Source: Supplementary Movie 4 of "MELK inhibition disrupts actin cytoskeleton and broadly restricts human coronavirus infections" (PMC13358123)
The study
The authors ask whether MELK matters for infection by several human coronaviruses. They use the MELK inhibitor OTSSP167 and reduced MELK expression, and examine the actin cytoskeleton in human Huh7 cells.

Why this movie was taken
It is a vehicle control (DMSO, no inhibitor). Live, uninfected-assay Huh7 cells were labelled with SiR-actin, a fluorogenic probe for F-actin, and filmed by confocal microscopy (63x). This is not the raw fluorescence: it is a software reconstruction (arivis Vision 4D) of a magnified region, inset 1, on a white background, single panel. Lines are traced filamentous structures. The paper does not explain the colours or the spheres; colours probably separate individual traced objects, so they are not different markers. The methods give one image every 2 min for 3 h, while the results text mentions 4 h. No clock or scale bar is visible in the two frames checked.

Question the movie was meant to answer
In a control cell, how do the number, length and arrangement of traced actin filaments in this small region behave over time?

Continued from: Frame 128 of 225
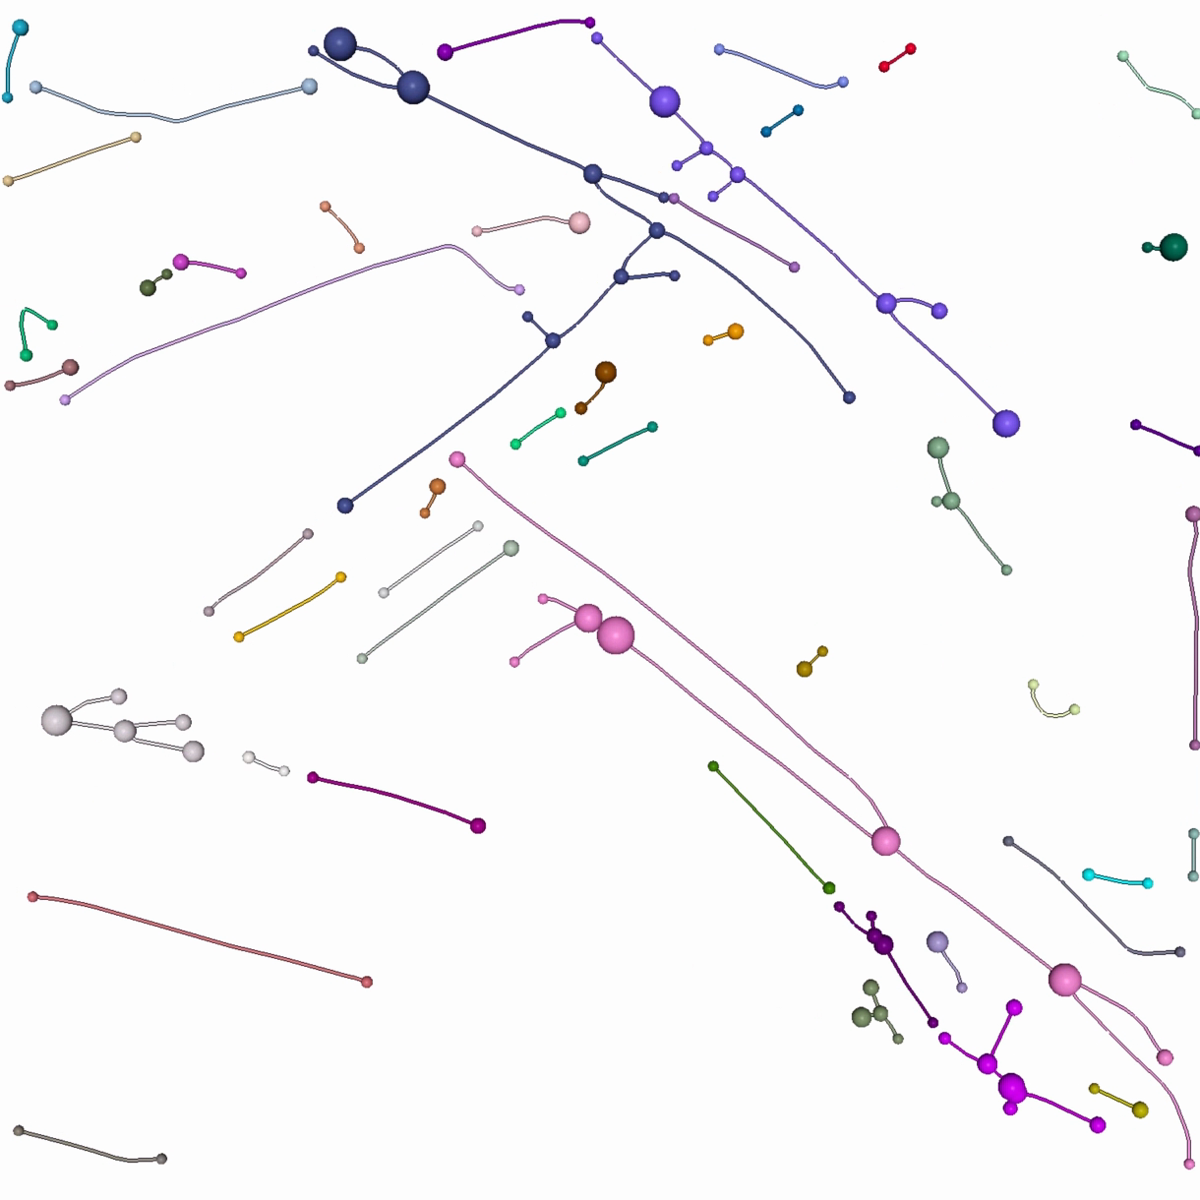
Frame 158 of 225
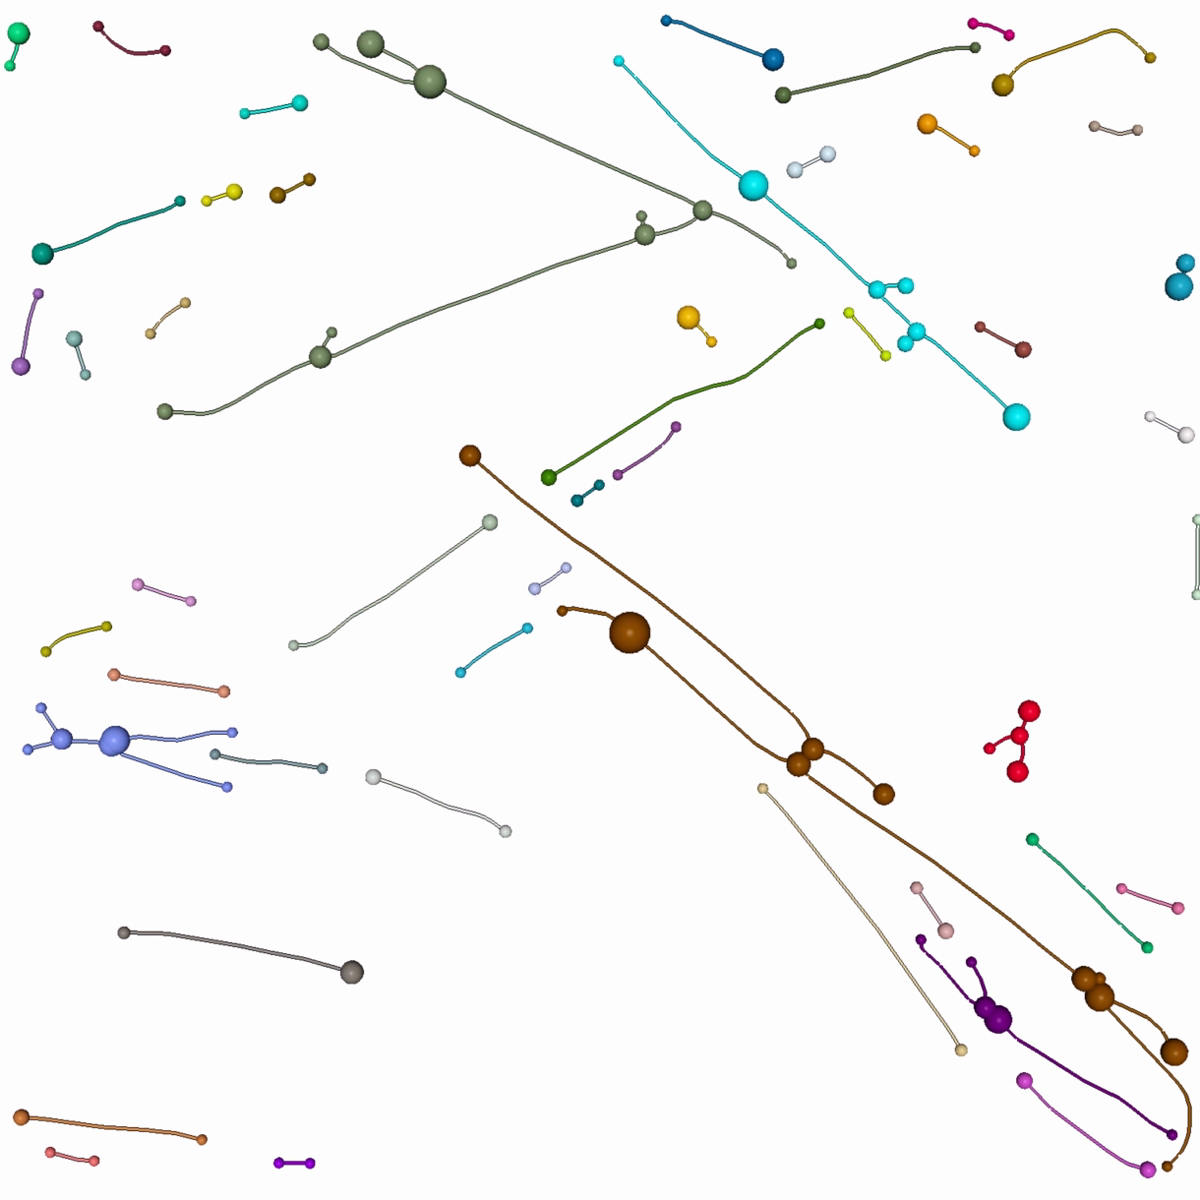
The neighbouring cell loses just over a quarter of its lowest far-side fibre. The trace shortens from about 8 to 6 µm, progressively from its outer end while its inner end stays fixed, then holds. The fluorescence of that outer stretch fades to background while the inner stretch keeps its signal, so this is real local loss of labelled F-actin and not only a trace gap; the retained inner signal argues against a general focus change. Pointed-end loss or cofilin severing could do it, but the polarity is unknown.

Meanwhile the bright cell's new bundle below the lowest main bundle nearly doubles in SiR-actin signal and becomes one long fibre, so opposite changes run side by side. It briefly joins the neighbouring fork, then separates without recoil. The lowest main bundle's fork near the flank persists throughout.

The oblique bundle's upper link is lost, briefly restored and lost again, and it ends as two aligned pieces on either side of the central array. The long shallow fibre above keeps shifting toward the flank and meets the upper fork repeatedly; in the fluorescence these fibres cross near that point, so contact there need not mean attachment. The central bundles are briefly bridged at both alternative junctions, supporting alternating branch points. The cell-free gap has closed to a small opening.

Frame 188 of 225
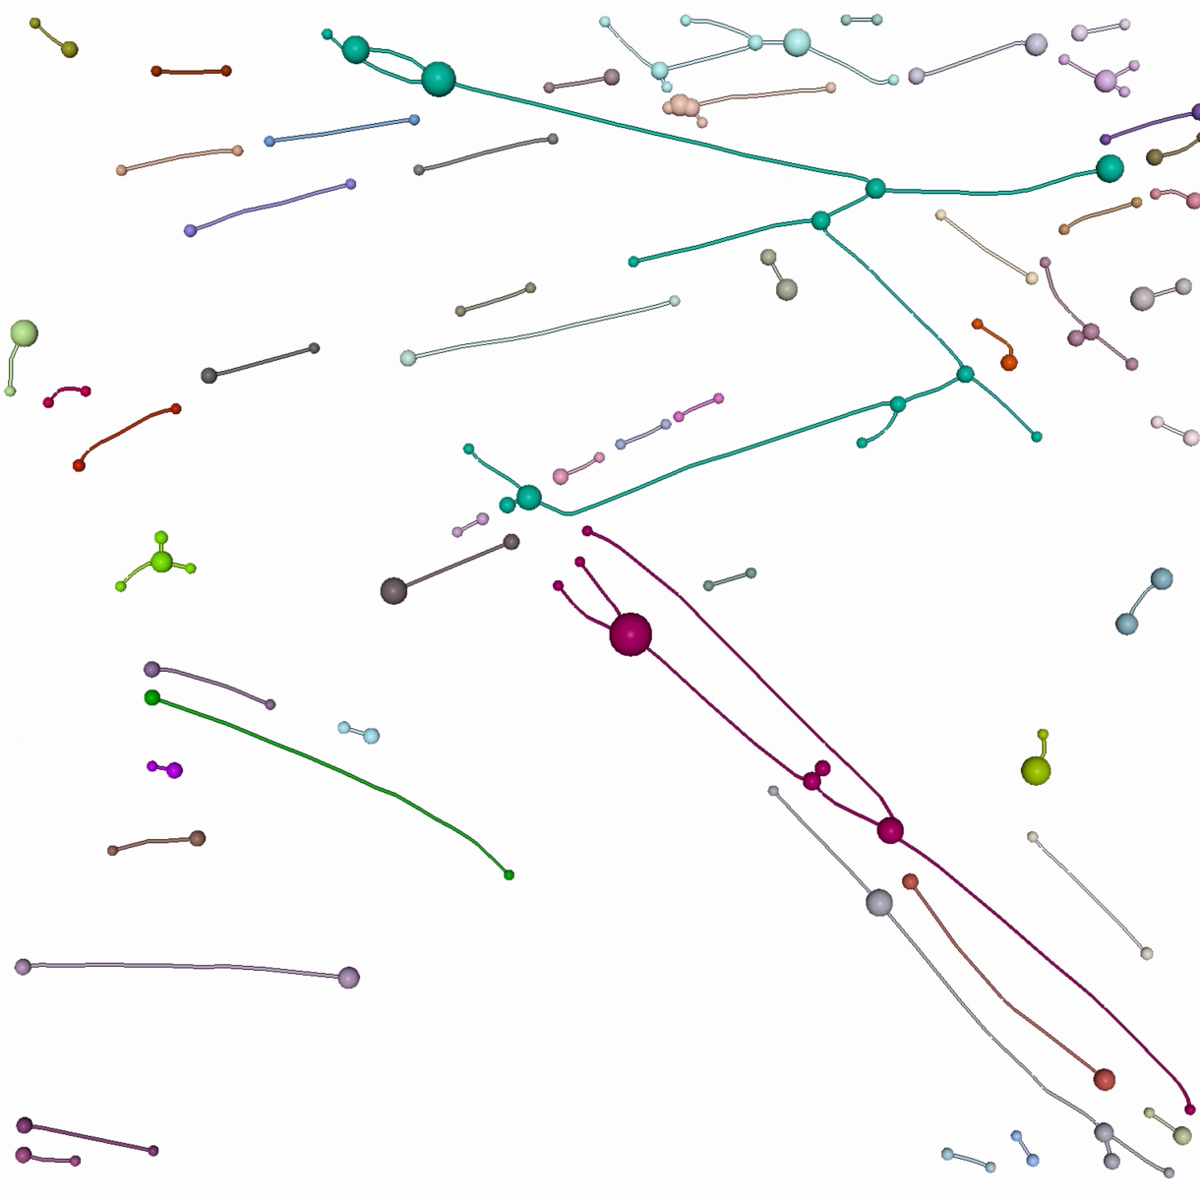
The bright cell swings its upper stress fibres toward the flank. The upper bundle pivots by about 11° around a nearly fixed outer end, mostly in about 20 min after frame 163, while the oblique bundle turns about 10° the other way. Sample drift is negligible, so local stretching or actomyosin flow is probable. The upper fork advances in nearly every step; the fluorescence shows it as a crossing of two thick bundles, so rotation of the bundles would slide it along without zipping.

The neighbouring cell's lowest far-side fibre regains the length it had lost. Its trace is restored in one jump by frame 175, but its outer fluorescence refills gradually, along a shallower line. This favours renewed assembly or recruitment.

The new bundle below the central pair grows as bright as its neighbours and draws about half a micrometre closer to them, as bundles do when they fuse sideways elsewhere (PMC4714978).

The upper bundle continues into an arm beyond the steep flank bundle that lasts, while the fork's lower arm loses much of its far portion. At the end, an in-line piece bridges the upper network to the oblique bundle, too recently to trust. The central junction settles at its flankward position, which weakens my alternating-branch reading, and the lowest main bundle's fork becomes intermittent and is lost.

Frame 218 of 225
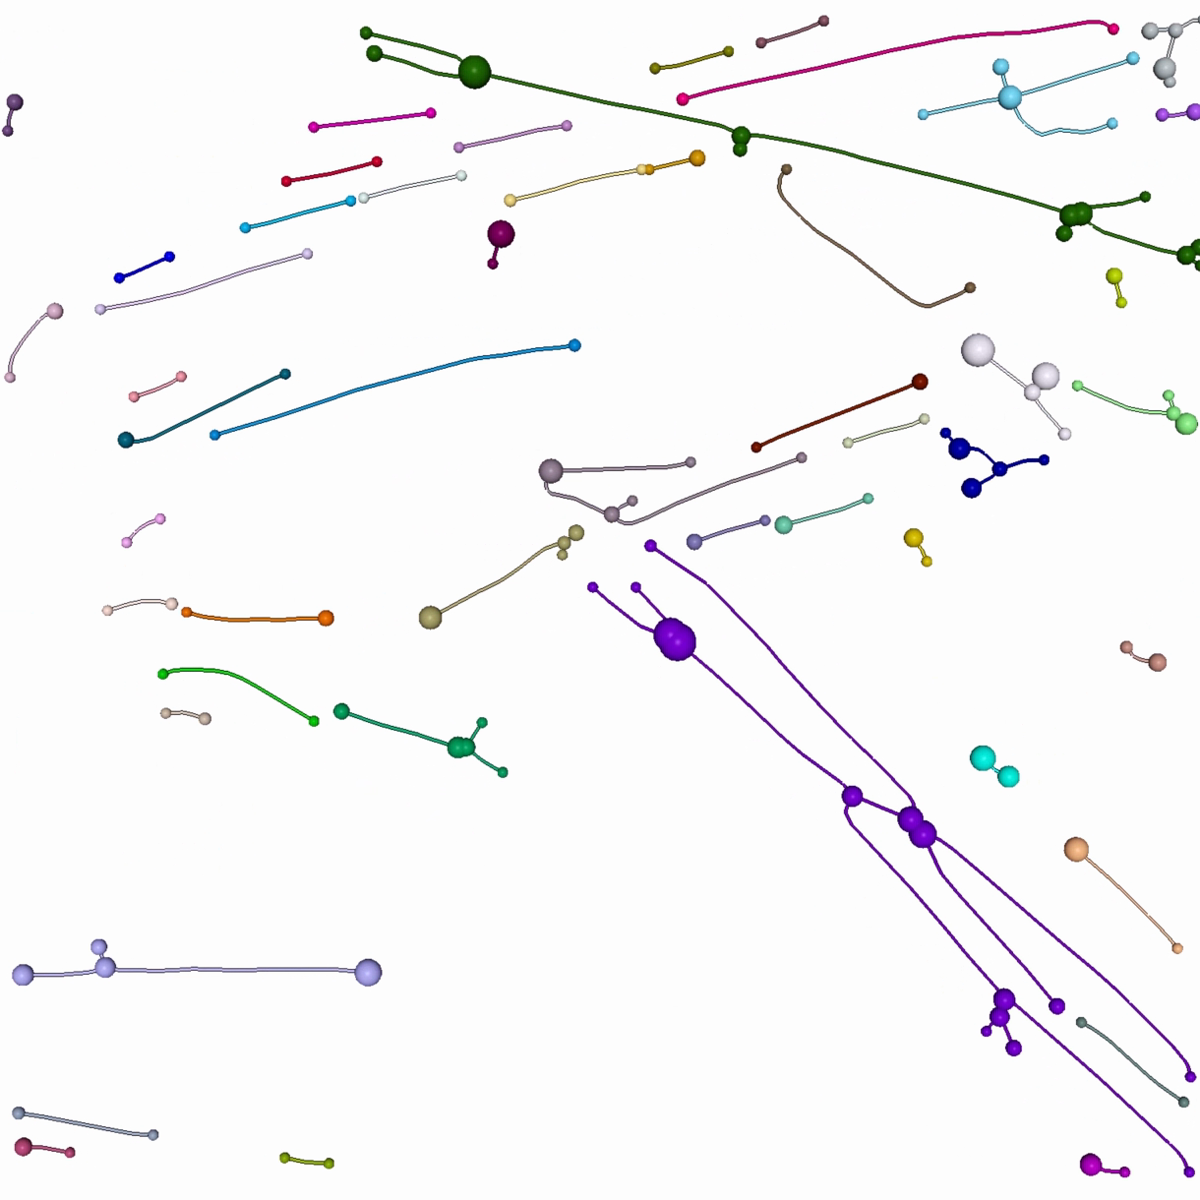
The cell's upper stress fibres and oblique bundle lose their traced connection. The upper bundle has finished most of its rotation and holds its angle within about 2°. Its fork still advances toward the flank in every step, about twice as far as the steep connecting bundle and several times farther than the central junction; with rotation over, a sliding crossing point or branch choice, zipping, and local deformation all remain possible.

The new bridge to the oblique bundle is lost early, confirming it was brief. The oblique bundle then leaves the central array, and late in the interval the steep connection and its corner fragment. In the fluorescence that connection thins along its upper part while its lower end stays dense and in place, so gradual loss of actin or crosslinks fits better than recoil after tension failure. The cell-free gap has reopened beside the outer tip of the central pair.

The central junction holds its flankward position. The parallel lower bundle, still drawing toward the central pair, is traced as joined, separate, then joined again, because close bright strands lie at the limit of separation. A long far-side fibre repeatedly breaks and rejoins in line, weakening the lasting continuity I inferred there. The lowest far-side fibre keeps its length while its SiR-actin signal rises by more than half, so it is thickening or gaining label.

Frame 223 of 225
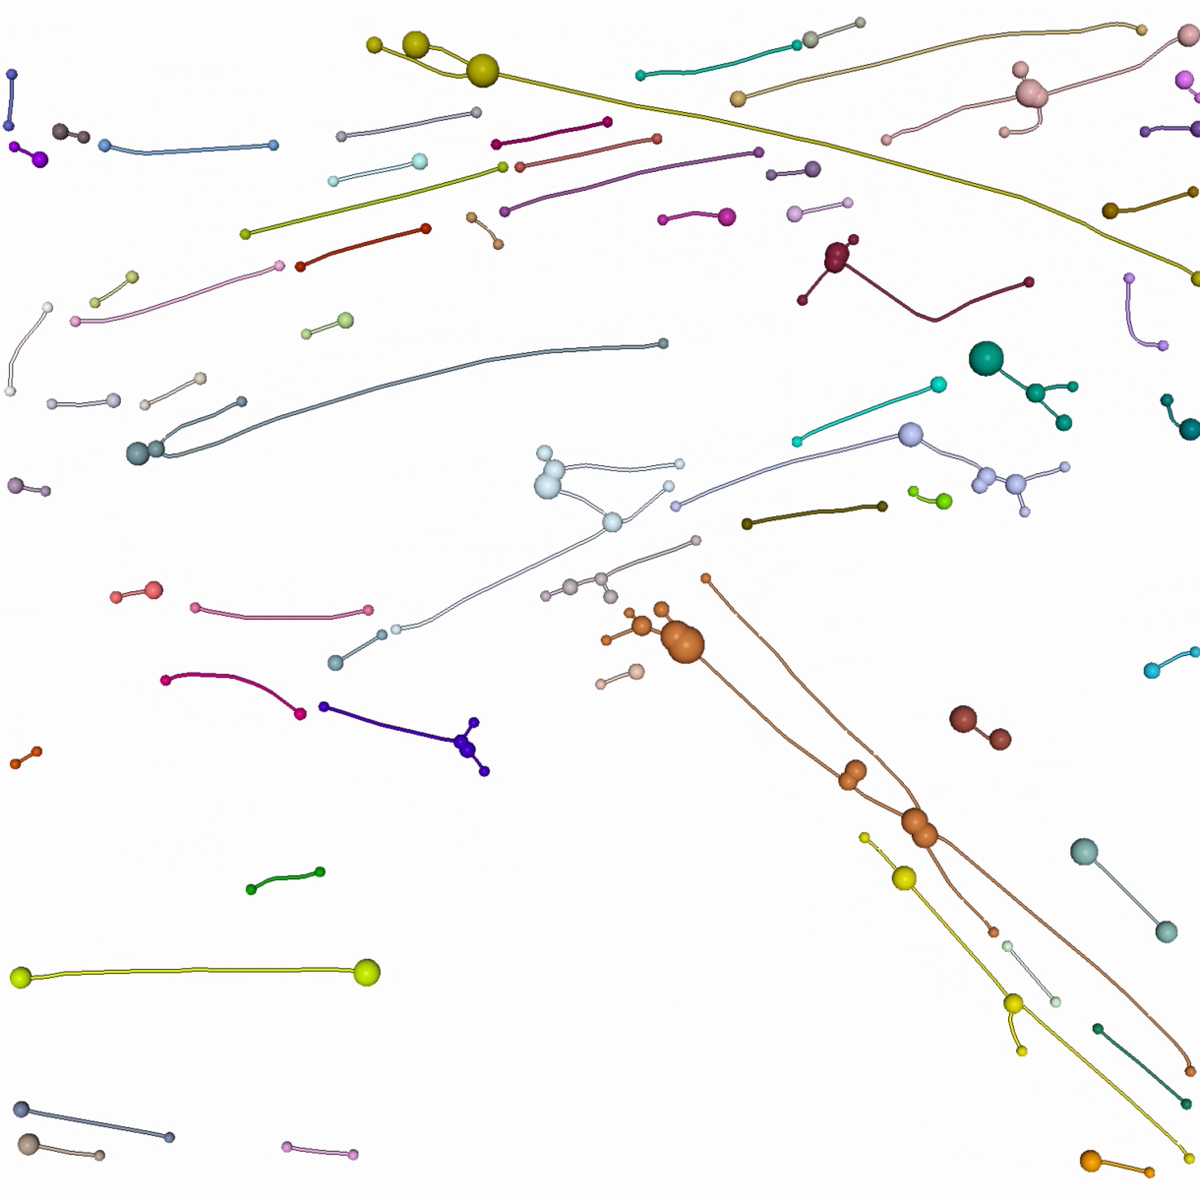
The cell keeps its main stress fibres to the end of this interval while the fibres between them swap partners again. In the oblique network, a long arm comes free and then joins a branched piece nearer the flank; a formerly isolated oblique fibre takes its place. Crosslinkers could be releasing and recapturing neighbouring bundles, though dim SiR-actin gaps would be traced alike. The steep corner that had fragmented is traced again, so that break was reversible.

The parallel lower bundle leaves the central system and stays separate, confirming marginal contact, while the central junction still holds. One lower branch opens an in-line gap without recoil. The upper fork edges flankward, then slips slightly back, so its steady advance has paused.

A long far-side fibre extends by over a third and acquires a sharp fork with its neighbour; assembly is possible, but joining and gap bridging fit the abrupt change better. The lowest far-side fibre barely changes: the control architecture persists while its traced connections keep changing.

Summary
Stress fibres in cells are crosslinked bundles of F-actin that myosin II can tension, so they can hold their form while their subunits turn over. The movie holds 91 acquisitions, 2 min apart, and the clock in the paper's whole-field movie ends at 3 h, so 3 h is the right duration.

The region, about 28 µm wide, covers a corner of one bright Huh7 cell, a cell-free gap and part of a dimmer neighbour. At the start, the bright cell had long, nearly parallel bundles joined into one large network. Through frame 55 (about 43 min), the array moved toward its flank mainly because the whole sample drifted by about 4.4 µm; links opened and closed without recoil. Between about 40 and 80 min (frames 51–101) the array thinned, leaving mainly thick bundles. Drift then nearly ceased. From frame 128 (102 min), a new bundle grew beside the central pair and drew closer to it. By frame 188 (150 min), upper and oblique bundles had rotated oppositely; by frame 218 (174 min), the link between them was lost. The central pair survived to the end. Uneven actomyosin flow or cell deformation probably contributed. Assembly and severing of individual filaments were never shown directly.

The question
The movie answers partly. Arrangement: a single polarised network becomes separate systems, then a central pair beside numerous shallow-angle pieces, while some long bundles persist. Number: traced objects average about 45 in the first 30 frames, 56 around frames 30–80, 43 around frames 100–160 and 52 at the end, so there is no one-way trend. Length: total traced length falls by about a third, from roughly 370 to 240 µm, between frames 60 and 100–130, then recovers only slightly to about 270 µm; the longest connected network falls from about 150 to 45 µm. Local SiR-actin fluorescence falls too while the whole field stays level, so this is probably real loss, although drift also changed what the crop contains. Median object length hardly changes. Most abrupt joins and breaks are trace gaps in dense or dim signal. SiR-actin's own stabilising effect limits the answer, and one control region cannot show what MELK does.

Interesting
1. Upper and oblique bundles rotate by about 10° toward a common direction (frames 158–188), the upper one around a nearly fixed outer end. This could be myosin-driven realignment or whole-cell deformation. I am confident that it is not drift, but unsure of its cause. Track raw SiR-actin against substrate beads, with and without mild myosin II inhibition.

2. A bundle appears beside the central pair from near-background signal in about 15–20 min, brightens, and moves about 1 µm toward the pair over the next hour (frames 120–211). New assembly or recruitment followed by lateral fusion would fit. Confidence is moderate. Image α-actinin and myosin II with actin by live super-resolution, and photobleach a mark to separate assembly from sliding.

3. The lowest far-side fibre, in the neighbouring cell, loses just over a quarter of its length from its outer end (frames 128–158), then refills it along a shallower line by frame 175 and brightens. The fluorescence supports real local loss and regain of labelled actin. Confidence is moderate for the event, low for the mechanism. Image paxillin for anchorage, photobleach marks along such fibres, and deplete cofilin.

